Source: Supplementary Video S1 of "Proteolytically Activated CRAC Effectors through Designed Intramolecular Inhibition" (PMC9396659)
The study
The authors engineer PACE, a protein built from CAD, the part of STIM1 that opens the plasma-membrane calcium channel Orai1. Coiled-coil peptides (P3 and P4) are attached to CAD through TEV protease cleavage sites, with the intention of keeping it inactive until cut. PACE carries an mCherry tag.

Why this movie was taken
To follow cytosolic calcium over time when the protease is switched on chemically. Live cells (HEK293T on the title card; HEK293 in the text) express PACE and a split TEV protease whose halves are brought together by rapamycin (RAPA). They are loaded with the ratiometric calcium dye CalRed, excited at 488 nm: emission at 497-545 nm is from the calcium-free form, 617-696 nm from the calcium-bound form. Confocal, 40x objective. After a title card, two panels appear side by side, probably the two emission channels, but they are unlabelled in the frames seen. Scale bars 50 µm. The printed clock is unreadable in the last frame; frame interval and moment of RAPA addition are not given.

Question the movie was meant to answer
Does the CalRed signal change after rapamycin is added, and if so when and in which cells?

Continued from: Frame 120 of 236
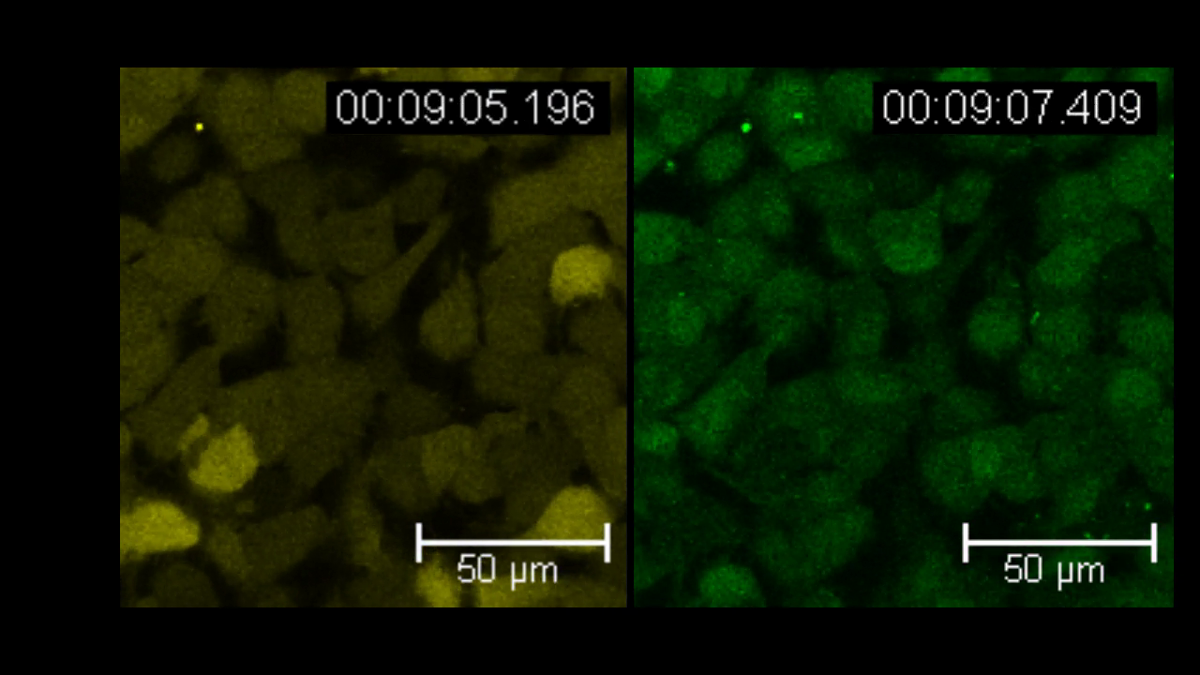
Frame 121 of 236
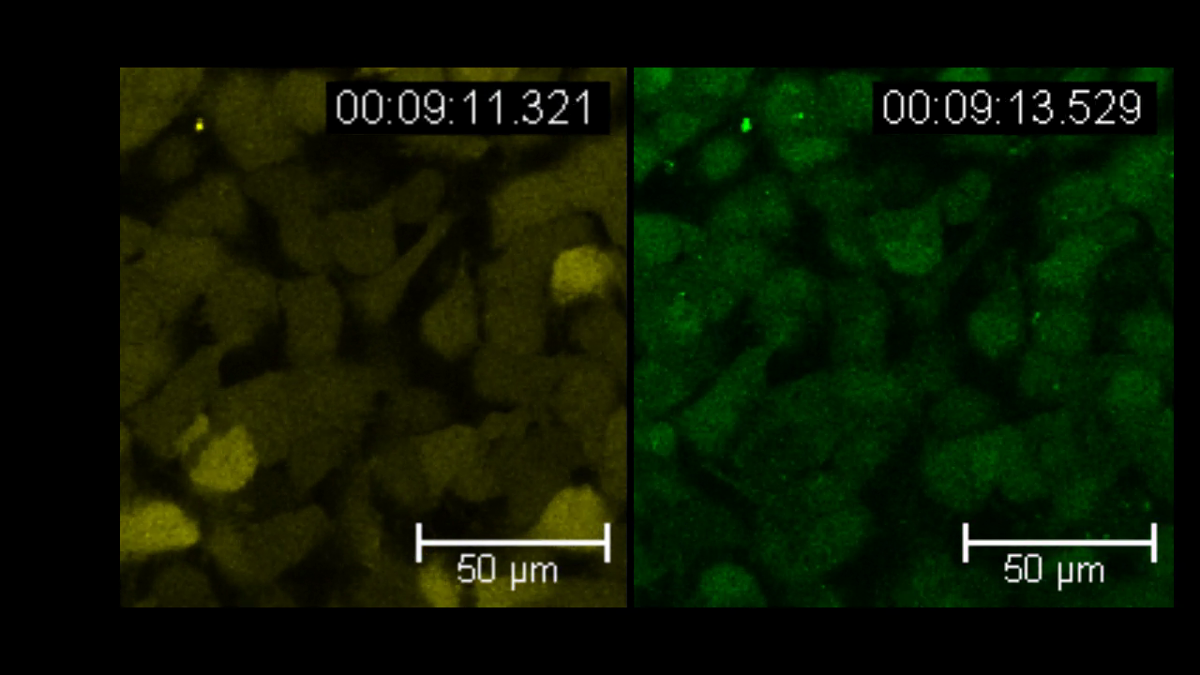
The HEK cells show no calcium change that can be separated from a shift in optical plane over these six seconds. Calcium-free CalRed emission falls in most cells, and the probable calcium-bound band weakens by a similar fraction instead of rising, so their ratio hardly moves. Further Orai1 entry should push the bands apart and differ with each cell's PACE and protease levels, so this shared loss does not report it; nor does it report a loss of the calcium already gained.

The cells' anatomy supports the focal reading. The probable nuclei lose their contrast against the surrounding cytoplasm, while the tapered central-right cell shows a longer, thinner process, and the bright right-edge cell presents a smaller, ragged lower border. The plane has probably slid toward the flatter, attached part of the layer, where processes run along the substrate. The same descent would widen the gaps between cells. The bright minority is unchanged in membership.

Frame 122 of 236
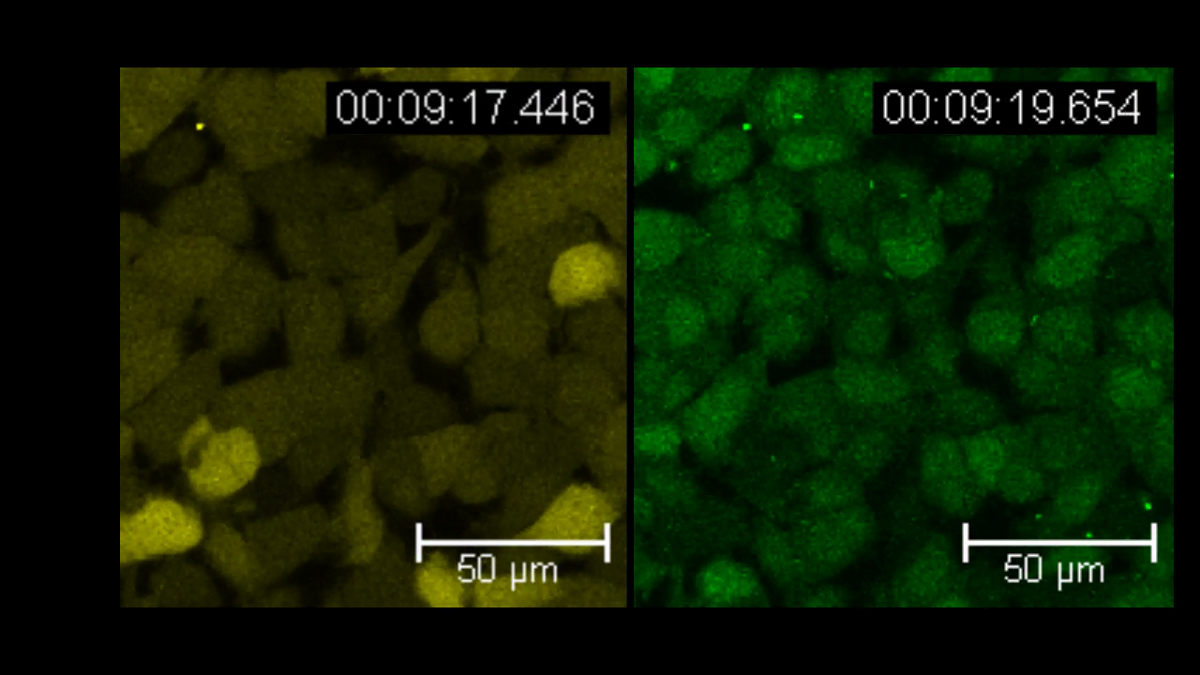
The HEK cells regain CalRed signal in both bands within about six seconds, so the preceding loss was mostly optical. The probable nuclei stand out again in the calcium-free band, gaps narrow between many neighbours, and the elongated cell near the bright group reappears. The plane has probably returned to the thicker cell bodies, by refocusing or after a disturbance.

Refocusing does not erase the calcium rise. The calcium-free band recovers a little more than its partner, trimming the band ratio by less than a tenth, yet the ratio stays about 1.85 times its level at 3:10–5:06. The elongated cell returns with calcium-free signal still less than half of its value then, so its gain was not just a matter of focus. If rapamycin went in only here, that earlier rise could not be its effect; the disturbance near 1:30 is the better candidate for the addition.

Cells cannot respread this fast, so the gaps that closed were defocus, although many gaps remain wider than before 7:00. The bright minority sharpens, and one member's strip rejoins its body around a dark pocket. No new cell joins them.

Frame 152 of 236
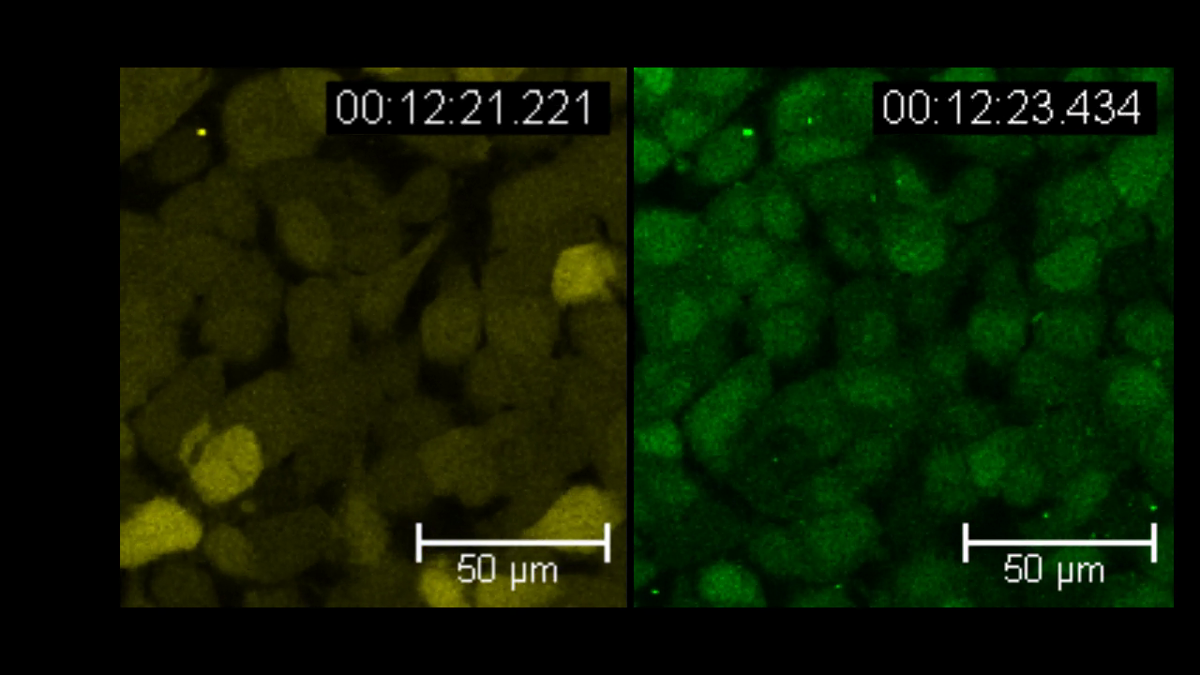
The HEK cells let calcium slip back, then begin to raise it again. From 9:17 to about 10:43 the probable calcium-bound CalRed band weakens while calcium-free emission recovers slightly, so the band ratio falls from about 1.85 to 1.5 times the 3:10–5:06 level. Opposite changes fit pumps temporarily outrunning influx better than bleaching, though some refocusing may contribute. The ratio then turns and reaches about 1.7 by 12:21, this time mainly because calcium-free emission falls. Calcium therefore never returns to its earlier low level. In other work, calcium-loaded calmodulin slowly uncouples STIM1 from Orai1 (PMC5648805), which could produce such a sag, but nothing here shows it.

One cell rises more plainly. In the upper centre, an oval about 15 µm across gains calcium-bound signal gradually and stands out by 11:20 and more by 12:21, while its calcium-free match dims slightly. This could be a small rounded cell or a nucleus with rising calcium, although the drifting plane may help reveal it.

The bright right-edge cell becomes narrower and more notched and keeps fading, through retraction or the same drift, while the tapered cell keeps its process.

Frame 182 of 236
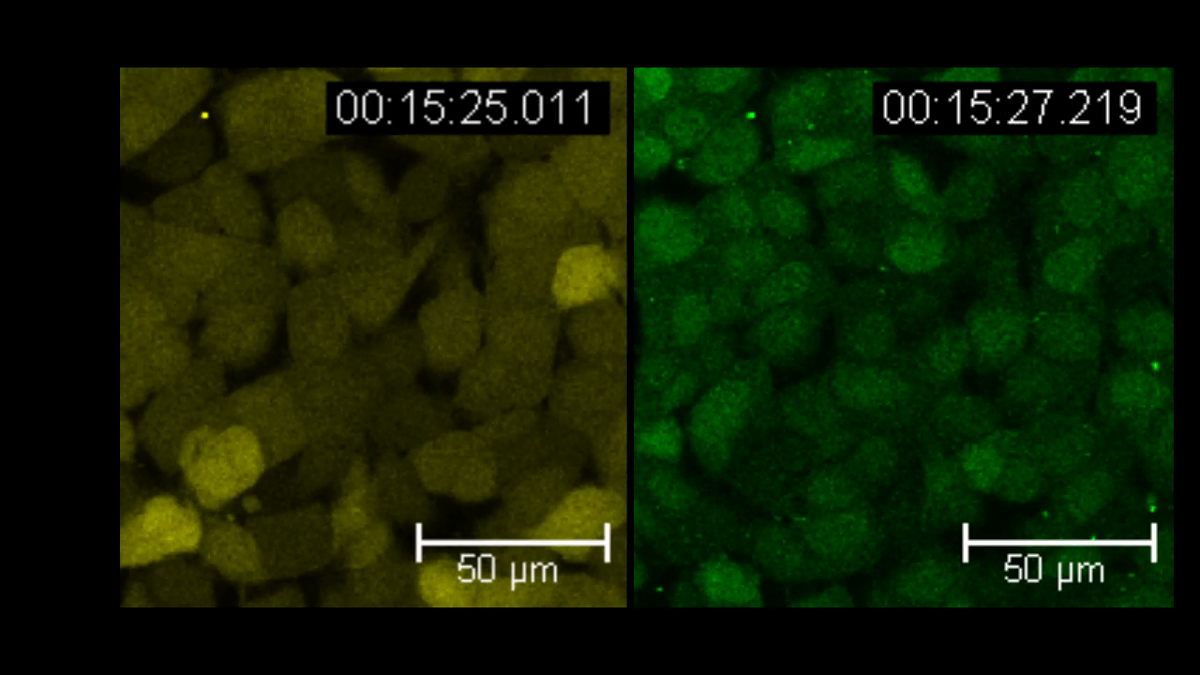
The HEK cells raise calcium a second time, and higher than before. The CalRed band ratio climbs steadily from about 1.7 to 2.1 times the 3:10–5:06 level by 13:59, because calcium-free emission falls by about a fifth while the probable calcium-bound band holds or rises slightly. It reaches about 2.3 by 14:48 and stays there to 15:25. The conspicuous brightening between about 14:24 and 14:54, notable at the left edge, upper left and upper right, is different: both bands gain together as gaps shrink, so most of it is refocusing onto a layer that had already changed.

The rise is gradual and uneven. The tapered cell, the upper-centre oval and the left-edge cells climb most, while the dark-bodied cell at the upper left hardly responds. Differing amounts of cleaved PACE could cause this mosaic as influx outruns the pumps, but rapamycin timing is unmarked, so cause is unproven.

The right-edge bright cell gains nothing, consistent with an mCherry signal. The lower-left bright cell's strip rejoins its body again, and the gap below the right-edge cell narrows, which also marks the shift in plane.

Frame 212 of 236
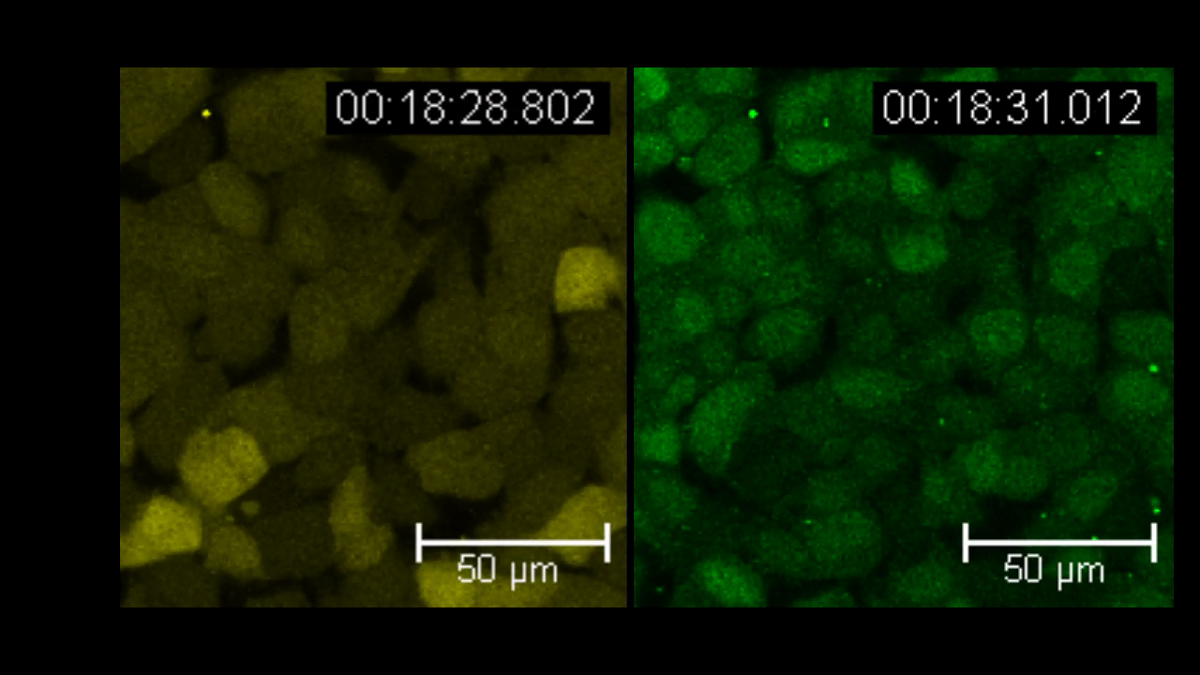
The HEK cells ease back from their second calcium peak but stay well above their earlier low. The CalRed band ratio slides from about 2.3 to 1.9 times the 3:10–5:06 level by 18:28, with the probable calcium-bound band falling by about a seventh and calcium-free emission ending slightly stronger. The bands move apart in the direction expected when calcium falls, and about seven in ten dim cells follow. Pumps may be catching up, or Orai1 may be inactivating: in other work, calcium-bound calmodulin slowly disrupts the STIM1–Orai1 complex (PMC5648805). Neither is visible here. Not every cell declines: the elongated cell and the one beside the lower-left bright cell keep most or all of their gain.

Focus still shifts. An oval cell or nucleus appears at the upper left by 17:27 and persists, while the round central-right cell merges into its neighbours and the cell below it looks longer and flatter. The right-edge bright cell squares its lower border, through remodelling or the same drift.

The bright minority changes little and gains no members, again favouring mCherry-PACE over changing calcium as the main source of its signal.

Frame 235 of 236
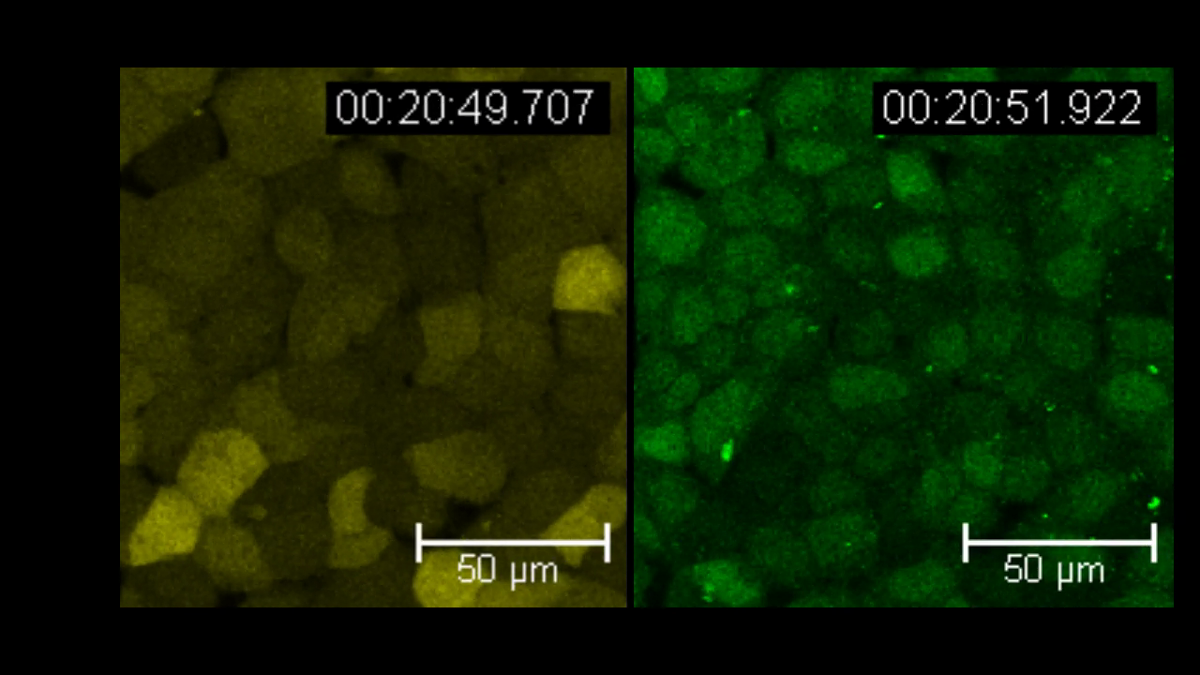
The HEK cells keep the raised calcium level to the end of this stretch. The CalRed band ratio stays near 1.9–2.0 times the 3:10–5:06 level. In the last 30 seconds the plane returns to one with almost no gaps, like that before 7:00. This gives a fair comparison: against 4:36, the probable calcium-bound band is higher and the calcium-free band lower in nearly every dim cell, so focus does not create the rise. Bleaching could deepen the calcium-free loss but not raise the other band. No cell joins the bright minority, and PACE and Orai1 remain an inferred cause.

One central-right cell rises again within this steady field. It gains calcium-bound and loses calcium-free signal from about 19:12, well before the plane moves, and by 20:50 stands out as a polygon. That is probably local calcium entry. Its sudden change of outline after 20:25 is more likely focal, as an additional small oval, probably a nucleus, appears beside it, the upper-left oval vanishes, and a slender process disappears.

Calcium-free puncta multiply late, including one in or on a lower-left cell from about 20:00. They may be dye trapped in vesicles or aggregates, and do not report cytosolic calcium.

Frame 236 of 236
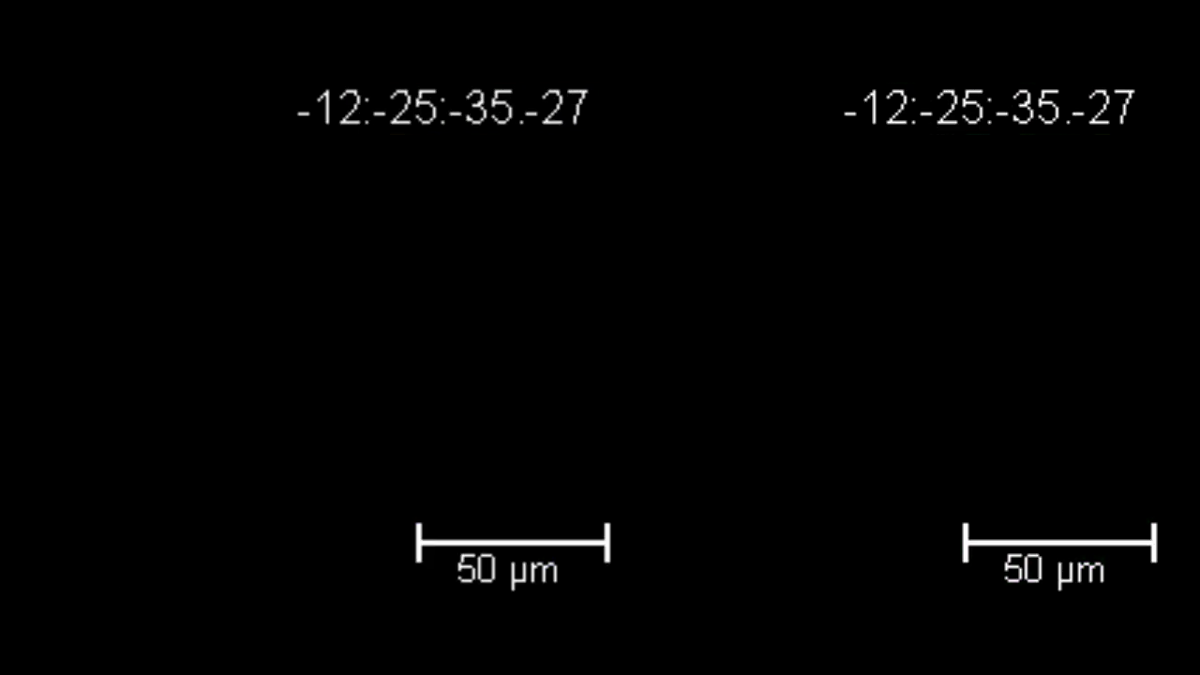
The HEK cells cannot be assessed here, because this final frame holds no image data. Both bands go completely black and the clock prints an impossible negative time, so acquisition had probably stopped. Calcium entry would shift CalRed emission between bands, and even sudden lysis would be unlikely to erase every cell, the bright minority and the trapped puncta at once.

The last usable view, near 20:50, therefore stands as the endpoint. Over those 21 minutes, calcium dipped slightly by 3:10, then rose from about 5:12 in nearly every dim cell. The band ratio reached about 1.9 times that low by 7:39, sagged to 1.5 near 10:43, peaked at about 2.3 near 14:48–15:25, and ended close to 2. The rise survives comparison in matched optical planes, but no frame shows that cleaved PACE or Orai1 caused it. The bright minority was present from clock zero and gained no lasting members; its most intense cells faded, probably as mCherry bleached, while its split member shifted like the responding cells. The addition time, a no-rapamycin control and cells lacking PACE would be needed to assign the cause.

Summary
HEK293T cells keep cytosolic calcium low by pumping it out against a steep inward gradient. Rapamycin should rejoin the TEV protease halves, which should cut PACE's coiled coils away so that CAD can open Orai1. Calcium entry would then lower CalRed's calcium-free emission and raise its calcium-bound emission. None of the molecular steps is visible here, only the two emission bands, whose identities are inferred.

From clock zero, most cells were dim in the probable calcium-bound band and a bright minority stood out. Both bands dipped and recovered together near 1:25 and 9:10, mostly through focus shifts. Between them the cells settled to a slightly lower calcium level by 3:10. From about 5:12 the two bands moved in opposite directions in nearly all dim cells. Their ratio rose to about 1.9 times its low by 7:39, sagged to 1.5 near 10:43, peaked at about 2.3 near 14:48–15:25 and ended near 2 at 20:50. The final frame is blank.

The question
The CalRed signal does change, in the direction of calcium entry, and the change is lasting and almost field-wide. It starts at about 5:12–6:26 (frames 82–94), with cells joining over roughly a minute, and a second rise runs from about 10:43 to 14:48 (frames 136–176). Left-edge, upper-right, tapered and elongated cells respond strongly; the dark-bodied cell at the upper left responds least. Focus alone is not enough: at 20:50 the layer is in a plane like that at 4:36, yet calcium-bound emission is higher and calcium-free emission lower. Bleaching cannot explain the reversals.

Cause is less certain. Addition is unmarked, but the paper's companion abscisic-acid recording also jumps near 1:24, then dips and roughly doubles its ratio. Addition near 1:25–1:30 and a lag of about four minutes are therefore plausible. Dim cells with no obvious PACE-mCherry also respond, and no untreated cells are shown, so a contribution from handling or illumination cannot be excluded.

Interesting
1. The bright right-edge cell stays dark in the calcium-free band and fades by about 40% in the other, while the split lower-left bright cell shifts toward calcium-bound emission after 5:12. The first is probably mCherry-PACE with little dye; the second may report calcium as well. Imaging mCherry at 561 nm before dye loading, then chelating external calcium, would separate these.

2. Ovals about 15 µm across, probably nuclei, have a lower band ratio than their surroundings, yet the ratio rises in both places. CalRed may emit differently there, or nuclear calcium may follow the cytosol. A far-red DNA stain and calibration with ionophore in each compartment would test this.

3. The response sags and returns about 9–15 minutes into the recording in many cells. Slow calcium-calmodulin uncoupling of STIM1 from Orai1 is known elsewhere (PMC5648805), but whether it acts on CAD freed from PACE is a guess. Repeating with calmodulin-binding mutants of CAD, and without rapamycin, would show whether the swing belongs to the engineered pathway.

